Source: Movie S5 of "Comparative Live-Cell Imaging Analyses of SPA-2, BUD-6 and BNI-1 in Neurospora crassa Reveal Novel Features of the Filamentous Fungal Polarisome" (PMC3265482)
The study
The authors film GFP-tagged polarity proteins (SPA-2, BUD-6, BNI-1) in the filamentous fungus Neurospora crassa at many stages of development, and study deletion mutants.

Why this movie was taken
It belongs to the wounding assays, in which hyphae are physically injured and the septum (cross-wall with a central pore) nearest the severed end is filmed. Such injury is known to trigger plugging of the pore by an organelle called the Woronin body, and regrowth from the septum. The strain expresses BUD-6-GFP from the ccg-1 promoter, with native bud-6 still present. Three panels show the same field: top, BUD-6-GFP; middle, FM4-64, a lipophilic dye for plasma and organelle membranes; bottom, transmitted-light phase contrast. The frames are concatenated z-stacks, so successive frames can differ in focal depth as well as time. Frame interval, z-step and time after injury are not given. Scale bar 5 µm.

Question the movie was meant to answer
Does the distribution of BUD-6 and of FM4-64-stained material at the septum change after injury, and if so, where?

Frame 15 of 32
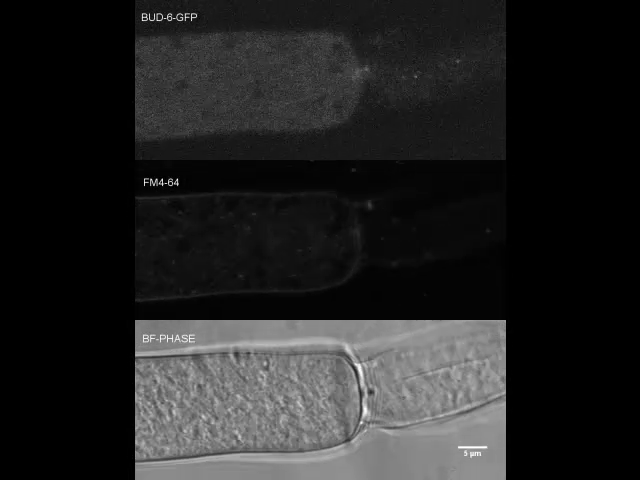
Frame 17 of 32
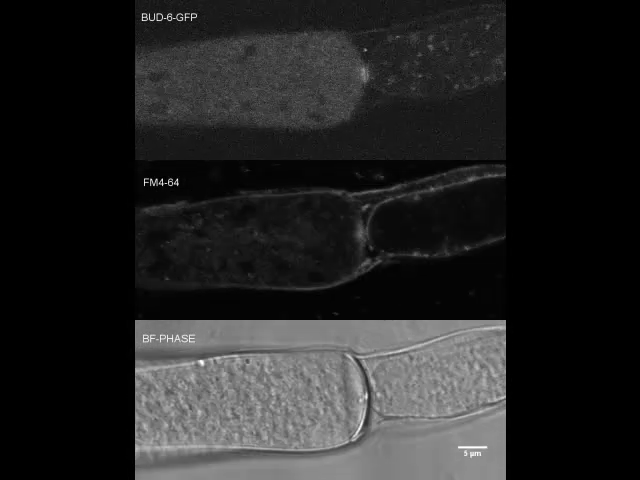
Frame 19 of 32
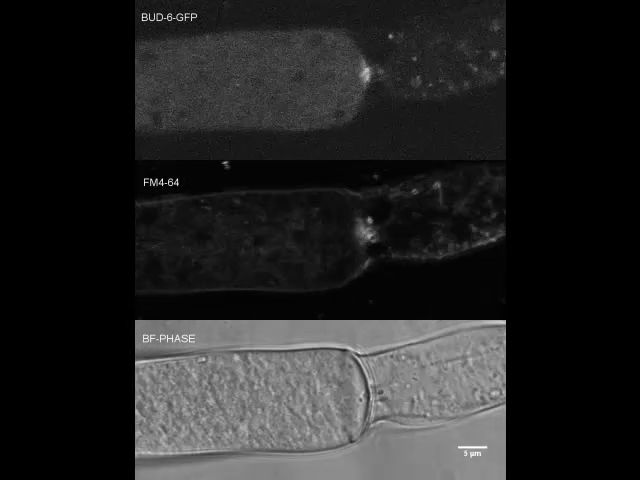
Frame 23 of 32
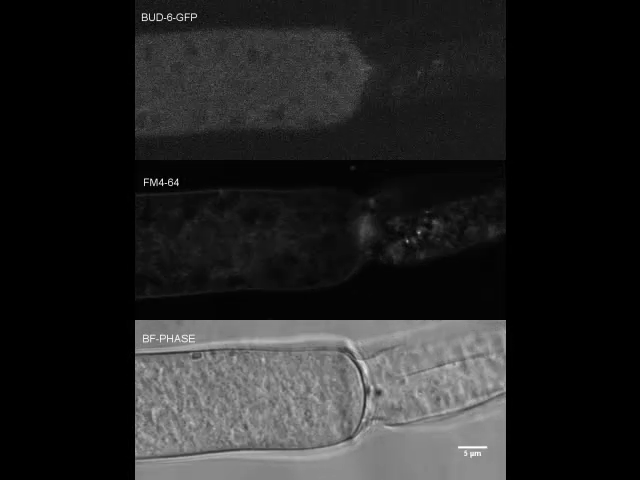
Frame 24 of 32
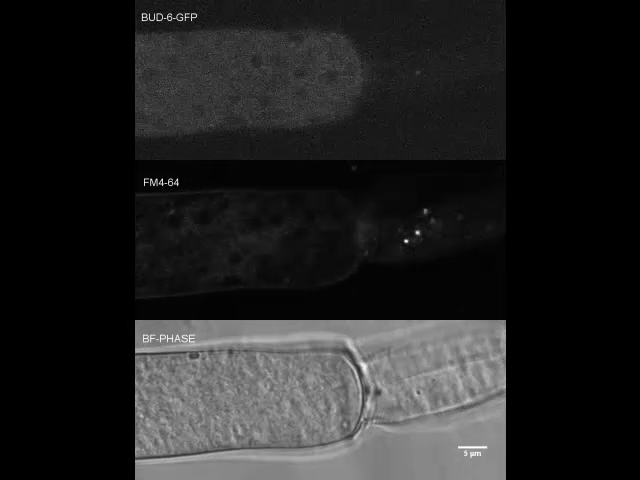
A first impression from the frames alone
The surviving protoplast of the severed compartment appears to fail within a single z-stack. Frames: in frame 17 a smooth FM4-64 dome encloses an almost dye-free interior; in frame 18 the dome is less regular; from frame 19 the contents are full of stained puncta. The matching depths of the second stack stayed dark, so depth alone does not explain it, and the GFP-channel haze also falls. Inference: a resealed protoplast loses its membrane barrier during or just before this stack. Since regrowth is the next thing seen, loss of that obstacle or of its residual turgor could permit the outgrowth. Imaging light or prolonged dye exposure could have caused the failure.

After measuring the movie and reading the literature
Cut fungal compartment suddenly lets dye in
In one wounded Neurospora hypha, the compartment beyond the plugged septum kept a membrane dye out at first, then let it onto its internal structures within about one image of a single z-stack, and was already stained when the surviving neighbour was next seen growing into it.

What is missing comes first. There is no impermeant dye, no time stamp, no low-light control and no view of the far end of the compartment. The event is seen in 1 of 4 wounded hyphae; the other 3 begin already stained. Cause and effect on regrowth are therefore untested.

When a Neurospora hypha is cut, a plug closes the nearest septum and the living side regrows. The compartment beyond the septum is usually treated as debris. In Movie S5 it was not debris at first: FM4-64 drew a smooth outline around a nearly dark interior through the second stack and in frames 17-18.

Between frames 18 and 19 this changed. Fine FM4-64 texture inside the severed compartment went from 1.5 to 5.2 and then about 8-10 grey levels; no second-stack frame exceeded 2.2, and the rise survives shifting the depth match by 1.5 planes either way. The living compartment stayed at 23-24, so this is not gain. The fourth stack's top planes, nearest in depth to frames 17-18, are full of stain (95th percentile 170 and 160 against 15 and 16), though that match is looser. The difference is most likely time, not focus.

The dye overlaps structures seen in the GFP channel: correlation rises from about 0.13 to 0.59-0.72. GFP puncta were present before and did not become more numerous, but some bleed-through is not excluded. With the broken outline, the best inference is loss of the plasma membrane barrier. Endocytosis fits poorly: onset is within one frame and the living neighbour takes up no more dye.

Three measurements cut against a clean, single rupture. GFP haze was already about 30% down before dye entry and hardly changed at the step. FM4-64 at the plug was already raised in frames 17-18. Curvature of the septum could not be measured well enough to show a pressure change. 'Resealed' also cannot be shown.

The link to regrowth is only an order of events in one hypha. The septum already bulged toward the severed side before the step. Light and dye stress remains a real possible cause (488 nm, 2 uM dye).

Fig. 4B prints both end states without remark and omits the third stack; Fig. 13 shows another hypha. Death of a wounded compartment beside a sealed neighbour is known, with immediate bleeding, from PMC5656841. What is left as new is a single late and fast loss after a dye-excluding phase: worth an impermeant-dye experiment, not a claim about what permits regrowth.

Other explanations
1. Depth only: frames 17-18 lack organelles. About 3%. For: planes differ, and the stack 4 match is loose (r about 0.65). Against: matched stack 2 planes dark, stack 4 top planes bright; GFP-channel puncta visible in 17-18.
2. Gain, display or bleed-through. About 3%. For: in frames 19-22 GFP is higher at FM-bright pixels (e.g. 42.6 against 30.8 in frame 21). Against: live side and background flat; detected GFP puncta do not increase (16, 18, 14, 12 in frames 17-20). The stack 4 comparison shows little GFP rise at brighter FM pixels but is confounded by GFP in the outgrowth. Bleed-through could inflate the overlap but not create the FM4-64 step.
3. Endocytosis or slow dye diffusion. About 6%. For: FM4-64 is an endocytic tracer; plug stain rises earlier. Against: one-frame onset in the interior, outline lost, live side in the same dye does not brighten.
4. Compartment already dead or leaky before stack 3, staining finishing then. About 8%. For: haze already down and plug stain already up in 17-18. Against: continuous outline and dark interior in 17.
5. Emerging tip breached the membrane (a cause, compatible with the main reading). About 15%. For: small GFP and FM spike right of the plug in frames 19-21. Against: no outgrowth visible in phase in 17-24; the spike lies at a phase-dark plug body.

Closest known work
Nearest: PMC5656841 (opened, passages): laser-ruptured Zymoseptoria cells bleed at once, the neighbour seals (all 69 ruptures), and the septum bends toward the dead cell. Same: dead compartment beside a sealed live one. What is left as new: the loss is delayed, after a dye-excluding phase, and caught between two frames, in one N. crassa hypha.
PMC3265482 (source; passages and figures): same hypha, end states printed, transition not described.
PMC12387980 (opened, passages): N. crassa cut hyphae; fimbrin patches gather at the plugged septum, then a new tip emerges. In the passages read, nothing on the membrane of the severed side.
PMC7138781 (opened, passages): laser-isolated compartments and new branches; no dye-barrier assay seen.
PMC5519613 (opened; no match for regrowth or lysis terms).
PMC8211606 (opened, passages): Chara membrane wounded by full-power 488 nm laser in labelled cells; relevant to the light rival, different dose and organism.
PMC10023807 (search listing only, not opened): septal plugging genes.

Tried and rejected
Depth-matching stack 1 to stack 3 failed (r at most 0.36), so stack 1 was not used for ratios. GFP-haze drop as proof of rupture: rejected, most of the loss precedes dye entry. Bulk flow in frame 18 from streaked puncta: not significant with bootstrap. Septum curvature as a turgor gauge: unusable (residual up to 9.6 px). S6 numeric box missed the compartment; judged by eye. Bleed-through test in stack 4 confounded by the outgrowth. Searches for delayed lysis of a severed compartment gating regrowth found none, within openly licensed titles and abstracts only.

